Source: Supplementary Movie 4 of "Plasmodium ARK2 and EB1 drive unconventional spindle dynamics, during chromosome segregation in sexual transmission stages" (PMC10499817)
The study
The authors use live imaging, super-resolution microscopy, proteomics and gene knockdown or deletion to ask where ARK2, a divergent Aurora-related kinase, is and what it does in the sexual stages of the rodent parasite Plasmodium berghei. When male gametocytes are activated in culture medium, they copy their genome three times, from 1N to 8N, within about 8 min, without the nucleus dividing between rounds.

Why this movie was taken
It compares ARK2 with a kinetochore marker in the same living cell. The parasite comes from a genetic cross and carries ARK2-mCherry (red) and NDC80-GFP (green, kinetochores); DNA is stained with Hoechst (blue). There is no knockdown or drug treatment. Single merged panel, one gametocyte, widefield fluorescence, 1 to 2 min after activation. 17 frames; the printed stills from this movie are 5 s apart, but the interval of the file itself is not stated. No clock or scale bar is visible in the frames seen.

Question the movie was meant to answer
Where are ARK2 and NDC80 relative to each other and to the DNA, and does the distribution of either change over time?

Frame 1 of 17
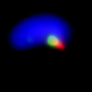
The male gametocyte is beginning a mitosis that runs inside an intact nuclear envelope. From other work on *Plasmodium berghei*, activation triggers three rapid genome duplications, each with its own spindle, while axonemes assemble in the cytoplasm. An MTOC at the nuclear envelope links the two: its inner part organises spindle microtubules, and its outer part carries the basal bodies. NDC80 is a kinetochore component that binds microtubules, so NDC80-GFP reports where the chromosomes attach. ARK2-mCherry reports a kinase that may regulate the spindle or those attachments; the movie asks whether the two proteins stay together as the spindle develops.

Here the kinetochores are gathered into one compact NDC80 focus at the indented edge of the single Hoechst-stained nucleus, so they have not visibly separated into two sets. ARK2 is also concentrated there: it overlaps part of the NDC80 focus but extends past it along the nuclear edge. The kinase therefore probably occupies neighbouring spindle or pole material as well as the kinetochore region, although microtubules are unlabelled. Movement between sequentially captured channels could also create some of this offset. A very faint patch elsewhere over the DNA is too weak to call a second kinetochore cluster.

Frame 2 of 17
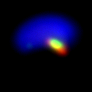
ARK2 now extends beyond the kinetochore cluster at both ends, as expected if the kinase lies along a short spindle with the kinetochores gathered part-way along it. The ARK2 band is already about 40% longer than in the first frame, so the spindle is probably elongating. A weaker ARK2 signal has appeared on the side that lacked it, while the stronger signal remains at the opposite end and more of the NDC80 focus overlaps ARK2. A simple shift between channels would push ARK2 to one side only, so this strengthens the earlier spindle or pole reading. The whole nucleus moved, though, so motion or a change in focus could still affect the apparent overlap and the unequal ends.

NDC80 remains one focus, now slightly more oval along the ARK2 axis. The kinetochores may be spreading along a growing spindle, but one frame cannot separate that from tilting, and they have not split into two sets. The DNA remains a single mass. The faint patch over the DNA persists, but its identity is still unclear.

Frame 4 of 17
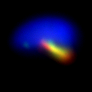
The spindle is probably elongating, and the kinetochores are spreading along it rather than jumping apart as two compact sets. Over two successive steps, NDC80 stretches from an oval into a rod on the same axis, while the ARK2 band lengthens to nearly one and a half times its earlier extent. This favours the spreading reading over tilting: a rod rotating into the focal plane should sharpen, yet the outer end becomes broader and more blurred, which also makes its exact length uncertain.

ARK2 overlaps most of the kinetochore rod but still reaches past it at both ends, so the kinase probably follows spindle microtubules towards the poles as well as lying near attachments. The outer end extends beyond the brightest DNA, probably in a DNA-poor part of the nucleus.

The DNA stays one mass, so the spindle is reorganising without nuclear division. The faint NDC80-channel patch is missing from the intermediate frame, but all dim nuclear haze is cut off there too, so this does not show that the patch came and went. It lacks ARK2 and remains unassigned.

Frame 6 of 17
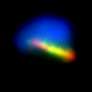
The spindle is probably still elongating, mostly by its inner end advancing across the nucleus while its outer end stays near the nuclear margin. The inner ARK2 tip moves by similar amounts in both steps, making the band more than a third longer. One pole may be anchored while the other migrates along the envelope, but neither MTOC is labelled. The outer end has sharpened, so my earlier argument against tilting is weaker: levelling into focus could add to the apparent growth.

The kinetochores remain a continuous, uneven series, with NDC80 strongest near mid-spindle and no clear split into two sets. ARK2 overlaps them along a band of nearly even brightness and dominates both ends, the outer one now a compact cap, consistent with additional spindle or pole association.

The inner ARK2 tip now almost meets the faint NDC80-channel patch. That could mark a pole-side site or lagging kinetochores, but the general rise in that channel's haze prevents reading it as recruitment. The DNA remains undivided.

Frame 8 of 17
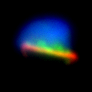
The spindle now probably spans the nucleus. The formerly inner ARK2 end has advanced in both steps to the opposite DNA margin, while the outer cap has moved little. The ARK2 band is a little over 20% longer. It remains continuous, but its middle is now somewhat dimmer than its ends, the first sign that the kinase is not evenly spread. The advancing end now bends into a clear hook, faintly visible before, and a shorter spur appears beside the outer cap. These could follow the envelope around the poles or be microtubules curving there; neither is labelled.

The kinetochores are dispersing along this axis: the bright NDC80 rod has loosened into an uneven series, with two bulges on the DNA-facing side and a brighter stretch between them on the ARK2 band. They may be attached at different positions, or beginning to separate, but they have not formed two pole-directed sets. ARK2 therefore tracks the whole spindle more closely than the kinetochores, although movement between channels could exaggerate the offset.

The DNA stays one mass. The earlier faint patch is no longer distinct from the advancing ARK2 end, so its identity stays open.

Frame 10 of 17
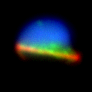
The spindle is probably still lengthening, and ARK2 is becoming concentrated in its two halves. The advancing ARK2 end shifts in each step, while the outer cap holds still and then also moves, leaving the band about 15% longer, with both ends now beyond the brightest DNA. Blur adds a little, but the bright ends themselves are farther apart. Growth at both ends weakens my one-anchored-pole reading.

The ARK2 band first narrows and dims at mid-spindle, then stays dimmer there, at roughly two-thirds of the end signal. With a bright focus at the advanced end as well as the outer cap, this is consistent with enrichment near two poles at opposite nuclear margins. The band is still continuous. The hook has travelled with its end, so it is probably attached to the pole region.

The two NDC80 bulges did not become separating sets: one has dissolved into diffuse signal, while the other persists beside mid-spindle. NDC80 is not depleted at mid-spindle as ARK2 is, and weak signal now reaches towards both ends, so kinetochores are probably still spreading along the spindle. The DNA remains one mass; a new faint NDC80-channel patch at its far edge is unassigned.

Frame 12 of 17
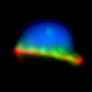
The spindle is nearing full span, with its growth slowing, while the kinetochores become more evenly distributed along it. ARK2's two ends move only about 5 to 7% farther apart, and the gain falls from the first step to the second, so growth has dropped well below the earlier rate. The ARK2 band now bows gently towards the DNA. It may be bending as its ends meet resistance at the nuclear envelope, but curvature or motion of the nucleus could do the same.

NDC80 first gathers into a bright mid-spindle mass and a separate focus near the outer end, then resolves into several foci along most of the ARK2 band, with haze reaching the hooked end. That fits kinetochores attached at many positions along the microtubules, still without two pole-directed sets; electron microscopy elsewhere shows them dispersed from pole to pole (PMC7340582). Their shifting offset from ARK2 within one step is probably partly movement between channels.

ARK2 remains enriched at both ends, with mid-spindle signal now about half that of the ends, and the hook persists. The faint NDC80-channel patch now lies deeper over the DNA, away from ARK2; it could be an unattached kinetochore. The DNA is still undivided.

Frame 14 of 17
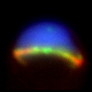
The spindle has stopped lengthening end to end and is bowing instead. ARK2's two end foci stay about the same distance apart, but the band between them arches clearly into the DNA, mostly in the first step. Following the curve, the spindle may be only a few per cent longer. It could be buckling as continued growth pushes against fixed ends, or it could be following a nucleus whose indented side is deepening, since the DNA margin curves with it.

Kinetochores still lie in a chain along the spindle. Much of the NDC80 haze over the DNA beside the outer half has faded, leaving foci near mid-spindle and weaker signal reaching both ends, including a small spot beside the outer ARK2 cap. They have not formed two pole-directed sets.

ARK2 is thinning from mid-spindle, where its signal above the local haze drops from about half to about a third of that at the ends. Comparing parts of one frame avoids most of the change in overall brightness, and bleaching alone should not spare the ends, but the raised haze makes the size of the drop approximate. The kinase may be leaving the central spindle or retracting with microtubules. The hook persists, the distant NDC80-channel patch is weaker, and the DNA is undivided.

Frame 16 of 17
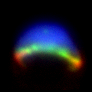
ARK2 is separating into two pole-side pools, and the kinetochores may be starting to follow. ARK2's two end pools persist, while its mid-spindle signal above the haze falls from about a third to about a fifth of theirs. The kinase may be moving with shortening microtubules polewards, or leaving the central spindle.

NDC80, brightest near mid-spindle before, first gathers into a large mass towards the hooked end and smaller foci on the outer half. It then thins in the middle, leaving two foci towards the hooked end and a streak running into the outer ARK2 cap. The middle keeps roughly 60% of the flanking signal, so a substantial bridge still joins the halves. Since NDC80 has regrouped before, and this dip appears mainly in one step, kinetochore segregation remains tentative.

The ARK2 ends are no farther apart and may be slightly closer, but the arch between them deepens along with the DNA margin, so buckling and nuclear reshaping both remain possible. The DNA is still one mass, and the distant faint NDC80-channel patch persists.

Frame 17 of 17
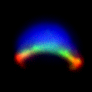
The spindle's two proteins now clearly occupy different parts of it: ARK2 is concentrated at the ends, probably near the poles, while NDC80 lies mainly between them. ARK2 tapers inward from both ends and is nearly gone at mid-spindle, where its signal above the haze is now less than a fifth of that at the ends. Both end foci look stronger, although a darker background means part of that is contrast. The ends are no farther apart, and the arch remains. A short ARK2 tail again shows beside the outer end, opposite the hook.

The kinetochores have not visibly moved further poleward. Near the hooked end, the NDC80 focus closer to the pole fades while the one nearer mid-spindle stays. The shallow dip at mid-spindle persists without deepening, and a broad bridge still joins the halves. ARK2 has therefore cleared the centre while many kinetochores remain there; they may be about to follow, but this frame does not show it.

Across the movie, both proteins extended from one region, but ARK2 became end-enriched without NDC80 forming two clear polar sets. The DNA ends as one mass, and the distant NDC80-channel patch is no longer distinct.

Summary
The male gametocyte builds a spindle inside a nucleus that stays undivided, and ARK2 then clears from the middle of it before the kinetochores do. The movie covers part of the 1 to 2 min after activation; its frame interval is not stated, so I time events by frame. In frame 1 the kinetochores (NDC80) form one focus at the indented nuclear edge, with ARK2 overlapping and extending past it. By frame 4 both have stretched into a band, as expected if kinetochores spread along lengthening microtubules. By frame 10 ARK2 runs between foci at opposite nuclear margins, about four times its starting extent. Growth slows by frame 12. From frame 13 the band bows clearly into the DNA, and its ends then move no farther apart, perhaps slightly closer. ARK2 is nearly even along the band in frame 6, dimmer at mid-spindle from frame 8, and less than a fifth as bright there as at the ends by frame 17. NDC80 still bridges the centre, with only a shallow dip in frames 16 and 17. In other work the NDC80 bridge separates into two halves that contract to foci by 3 min (PMC7340582); this movie ends earlier, with one DNA mass and no completed segregation.

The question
The movie answers it, though not through to segregation. ARK2 and NDC80 start in overlapping positions beside the DNA (frame 1), extend together along one axis (frames 2 to 7), and then diverge: ARK2 becomes concentrated at the ends, whereas NDC80 forms several foci joined by a bridge (frames 8 to 17). Both distributions therefore change, while the DNA stays one mass. ARK2 is not confined to kinetochores and probably follows the spindle towards its poles; neither microtubules nor poles are labelled here, but elsewhere ARK2 forms a bridge with two strong end foci, like the spindle protein EB1 (PMC12092005). The loss of ARK2 from mid-spindle holds when middle and ends are compared within each frame, so it is not just changing contrast. It could reflect retracting microtubules or kinase leaving them. Fine offsets between the proteins and the start of kinetochore segregation remain unsettled, because channels may be captured sequentially and this is one cell in widefield.

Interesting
First, ARK2 leaves the centre while many kinetochores are still there (frames 9 to 17). In another cell of this study, imaged slightly later, ARK2 is also gone from mid-spindle while an NDC80 bridge remains, and NDC80 then separates to both ends. The order may mean that half-spindles part first and carry kinetochores after them. I am fairly confident of the order, not of the cause. Imaging tubulin with both proteins would test it.

Second, ARK2 forms a hook beyond one spindle end (faint in frame 6, clear from frame 8), with a shorter tail at the other end in frames 7 to 9 and 17. It could be microtubules curving along the envelope, or ARK2 on the outer MTOC side; short axonemes lie at right angles to the spindle ends at this stage (PMC8789139). I am confident the hook is real, but not of its identity. Expansion microscopy with tubulin, centrin and envelope markers would test this.

Third, the spindle bows as its end-to-end growth stops, and the DNA margin curves with it (frames 12 to 17). Confined growth may buckle it, or the nucleus may reshape around it. Later cells in this study bend the other way, around the DNA, so the direction is not fixed. Cutting the spindle with a laser while imaging the envelope would separate these. A faint NDC80-channel patch without ARK2 also lies over the DNA (frames 1 to 6, and elsewhere in frames 10 to 16); it could be an unattached kinetochore or background, and my confidence is low.

